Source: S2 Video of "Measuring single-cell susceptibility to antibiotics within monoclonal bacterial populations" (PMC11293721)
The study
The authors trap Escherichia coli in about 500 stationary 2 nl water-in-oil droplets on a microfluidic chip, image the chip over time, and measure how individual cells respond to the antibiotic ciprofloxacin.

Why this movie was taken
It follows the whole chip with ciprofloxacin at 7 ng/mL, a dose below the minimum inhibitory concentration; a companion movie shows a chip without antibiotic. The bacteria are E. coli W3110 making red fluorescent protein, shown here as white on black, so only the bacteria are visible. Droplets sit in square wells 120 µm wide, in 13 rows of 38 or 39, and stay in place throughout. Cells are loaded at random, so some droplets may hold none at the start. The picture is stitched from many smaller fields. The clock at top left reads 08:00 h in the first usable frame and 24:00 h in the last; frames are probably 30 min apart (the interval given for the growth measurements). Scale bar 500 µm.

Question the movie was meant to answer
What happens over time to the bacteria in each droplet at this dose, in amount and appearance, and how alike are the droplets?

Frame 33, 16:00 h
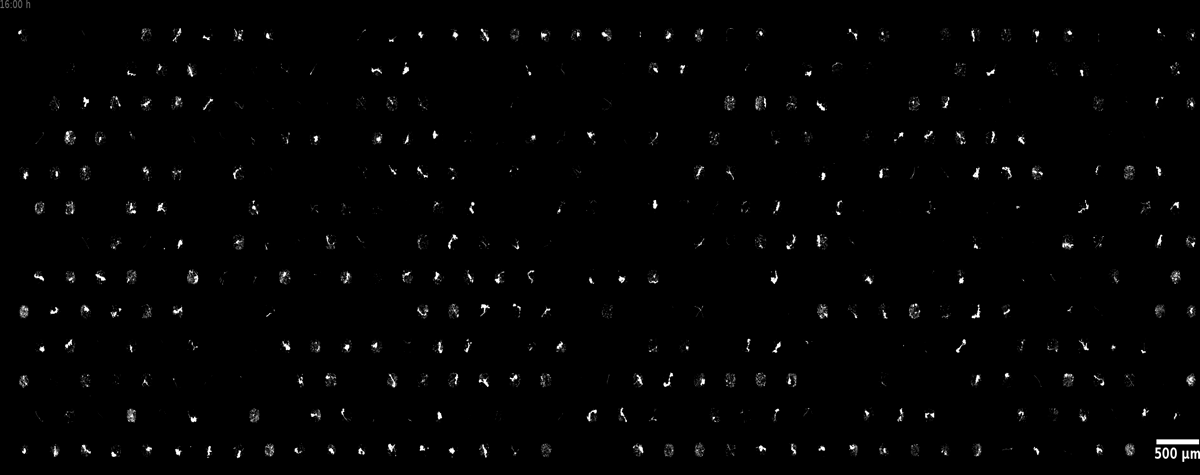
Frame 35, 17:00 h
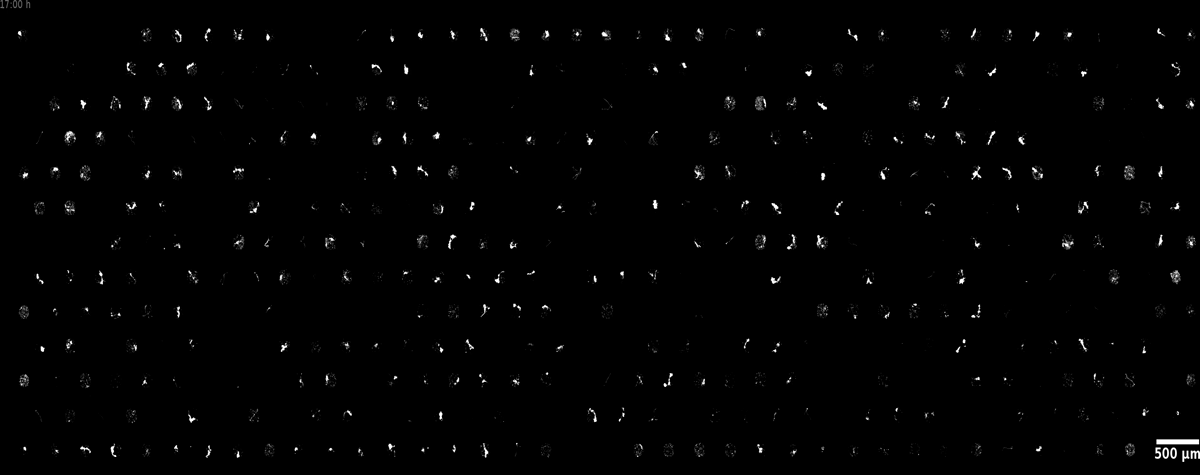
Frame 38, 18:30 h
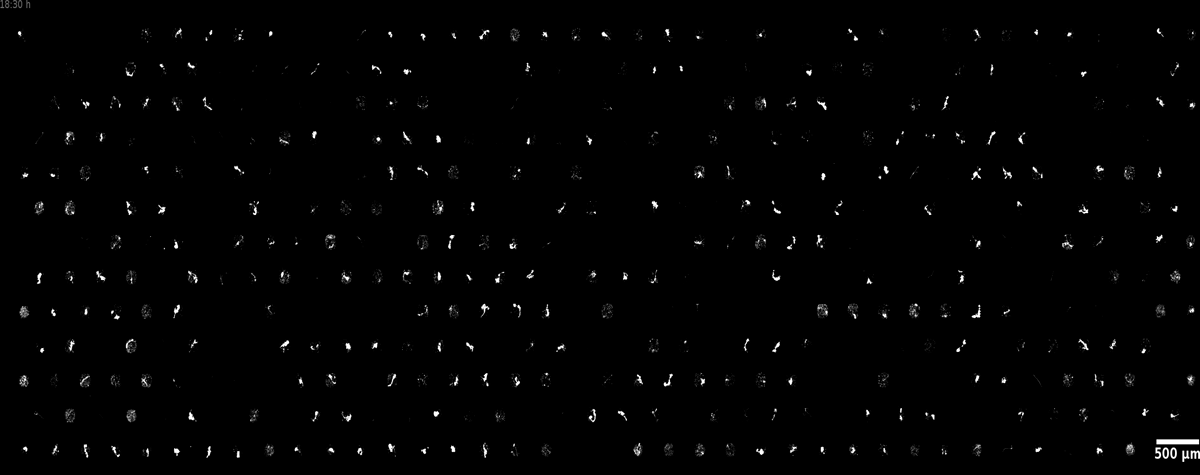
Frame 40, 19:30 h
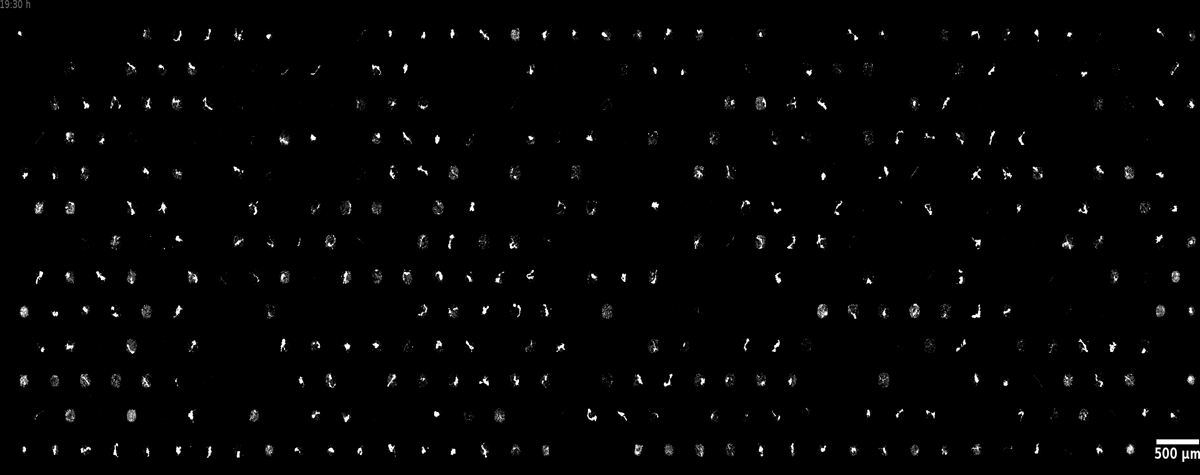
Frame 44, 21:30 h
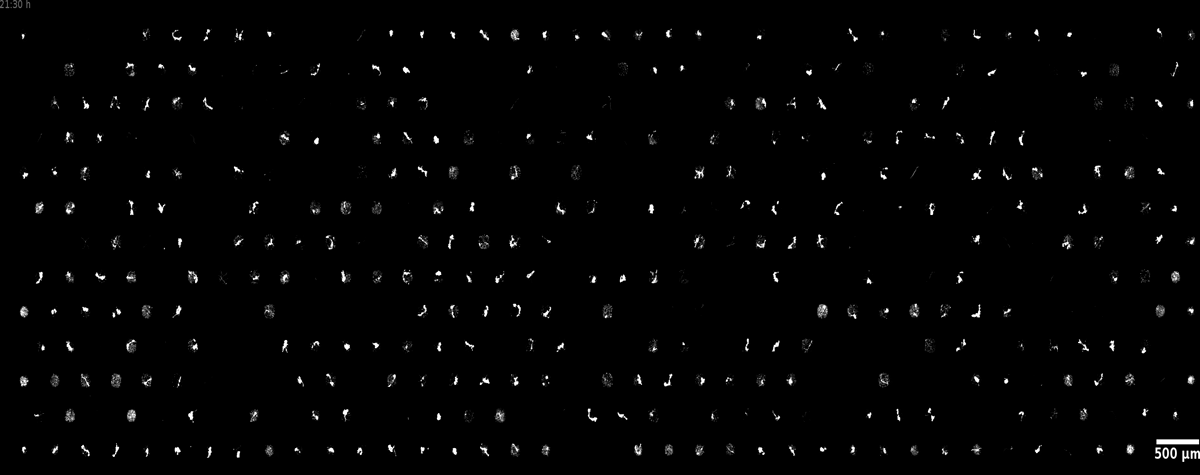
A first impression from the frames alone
Neighbouring droplets settle into either dispersed or compact states and then rarely switch, as if the state were inherited. Frames: within one row, even discs and compact bodies with few grains sit a few wells apart and mostly keep their form from about 19:30 h to the end. The notes report that clumps also form without drug. Established: K-12 strains carry surface adhesins whose expression switches heritably between on and off, such as antigen 43 and type 1 fimbriae. Inference: because each droplet descends from very few founders, a founder's adhesin state could make a whole droplet clump or stay dispersed, independently of SOS. This would give an all-or-none difference between droplets, but filament entanglement is a strong alternative.

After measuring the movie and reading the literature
Drops of bacteria clump or stay dispersed
On one chip without antibiotic, 347 droplets grown from one or a few E. coli cells sorted into 205 filled with separate cells and 142 holding a compact clump, while with low-dose ciprofloxacin the same two looks were only the ends of a continuum; whether the founder cell decides the form is untested.

The first reader saw neighbouring droplets on a low-dose ciprofloxacin chip settle as even discs or compact bodies, and guessed that the form is inherited from the founder. The tests that would show inheritance (adhesin mutants, a reporter, re-growth of recovered droplets) do not exist here, and founder counts from the compressed movies gave no stable answer (p 0.058 to 1.0).

The named droplets are largely as described; the third condensed slowly and the sixth is intermediate. Across 307 bright droplets, however, the forms are a continuum (one peak not rejected for coverage, p=0.43). From 19:30 to 24:00, 32 of 82 dispersed droplets crossed a single cut, while none of 38 clear discs became a clear clump. So the extremes persist, but there are not two states on this chip.

The drug-free movie, one chip, does split: 205 of 347 droplets dispersed, 142 compact, with one peak rejected from frame 22 on. The two groups have similar light at frame 12 and the same onset, then part over about frames 14-20. From frame 24 none of 136 clear discs became a clear clump. Drug and filaments are therefore not needed for clumping. Several measurements count against a clean reading: form and total light rank almost alike at the end (rho -0.93), the split is not visible within bands of equal light, display limits sharpen it, and many early compact droplets later filled (86 of 247 from frame 18).

On the drug chip, long early objects ended compact more often at three of five frames (for example 88 of 99 against 70 of 99, p=0.002), and clumps lie on filaments in close-ups. Filaments probably add a second route to clumps; this is inference from one chip.

The paper already reports drug-free clumps, suggests fimbrial adhesins and pictures both forms. Its Fig 4a also holds, without remark in the passages read, a low and a high group of final counts without drug, both present among droplets that began with one cell. If the low group is clumps, which I infer, founder number alone is excluded and a difference between founders, or chance nucleation, remains. Heritable on/off aggregation is known for Ag43, and aggregation in droplets is known elsewhere.

What is left as new is modest: how often each form occurs on one chip, when they part, and that the split is not clean at 7 ng/mL. The cause is open: founder-borne state about 0.4, nucleation about 0.3, motility about 0.2.

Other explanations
(a) Chance nucleation and capture, no inherited state: early bright grains merge into a clump. Against: no clear disc collapsed in S1 (0/136 from frame 24), though the watch is short. About 0.3; autoaggregation by AI-2 chemotaxis (PMC5056481, abstract only) is one route. 
(b) Founder difference in motility: settled non-swimmers pile up, swimmers fill the droplet. Untested; about 0.2. 
(c) Filament entanglement under drug. For: long early objects (8 px or more) end compact more often than short ones at frame 19 (46/52 v 101/141, p=0.014), 23 (88/99 v 70/99, p=0.002) and 25 (117/137 v 50/74, p=0.004); not significant at 17 (14/15 v 142/183) and 21 (70/83 v 86/115). Clumps sit on filaments in S3 and in Fig 5b. Against: rank correlations are -0.03 to 0.11; long objects may be early clumps, as a pixel is about 11.6 um. Likely contributor on the drug chip (0.65), not the cause in S1. 
(d) Founder number or growth alone: no onset or early-light difference in S1, and both count groups at one founder in Fig 4a. About 0.05. 
(e) Focus or display alone: no spatial pattern in S1 and the forms are plain in Fig 5a at high resolution. About 0.05, but display does sharpen the split.

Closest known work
PMC11293721 (source, opened): nearest. Same clumps in some drug-free droplets, same adhesin idea, and Fig 4a holds the two count groups unremarked. Left as new: the count of each form on one chip, time of separation, and loss of a clean split at 7 ng/mL. 
PMC3764049 (opened, passages): Ag43 phase variation is heritable; colonies and cultures of one strain aggregate or not. Same idea, but not droplets. 
PMC12849860 (opened, passages): E. coli droplets; controls aggregate heavily, streptomycin adds a subclass of dispersed droplets. Different drug, attributed to motility. 
PMC10703435 (opened, passages): aggregates formed from single cells in droplets; no two-state analysis seen. 
PMC5056481 (abstract only): motility and AI-2 drive autoaggregation; a rival.

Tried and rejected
Two clean states on the drug chip: not supported. 'Rarely switch': fails with one cut (32 of 82), holds between extremes (0 of 38). Founder count from movie spots: p from 0.058 to 1.0 depending on frames and threshold, so dropped; my first reading that 'any adhesive founder clumps the droplet' was contradicted (19/61, binomial p=0.002) rests on that unstable count and is withdrawn as a firm claim. All-adhesive mixing predicts more founders in clump-holding discs: not found (rho 0.05-0.10, p 0.2-0.5). Clump strength among discs as a third class: continuous. Onset as predictor in S1: none; on the drug chip later onset goes with discs slightly more (p=0.04). Filament length by rank: near 0, but long v short differs at 3 of 5 frames. Separation at equal light: not shown. Comparing chips at 12:30: the drug chip is then too sparse. One chip per condition only, with different display scales, so the drug effect on the split is not replicated.

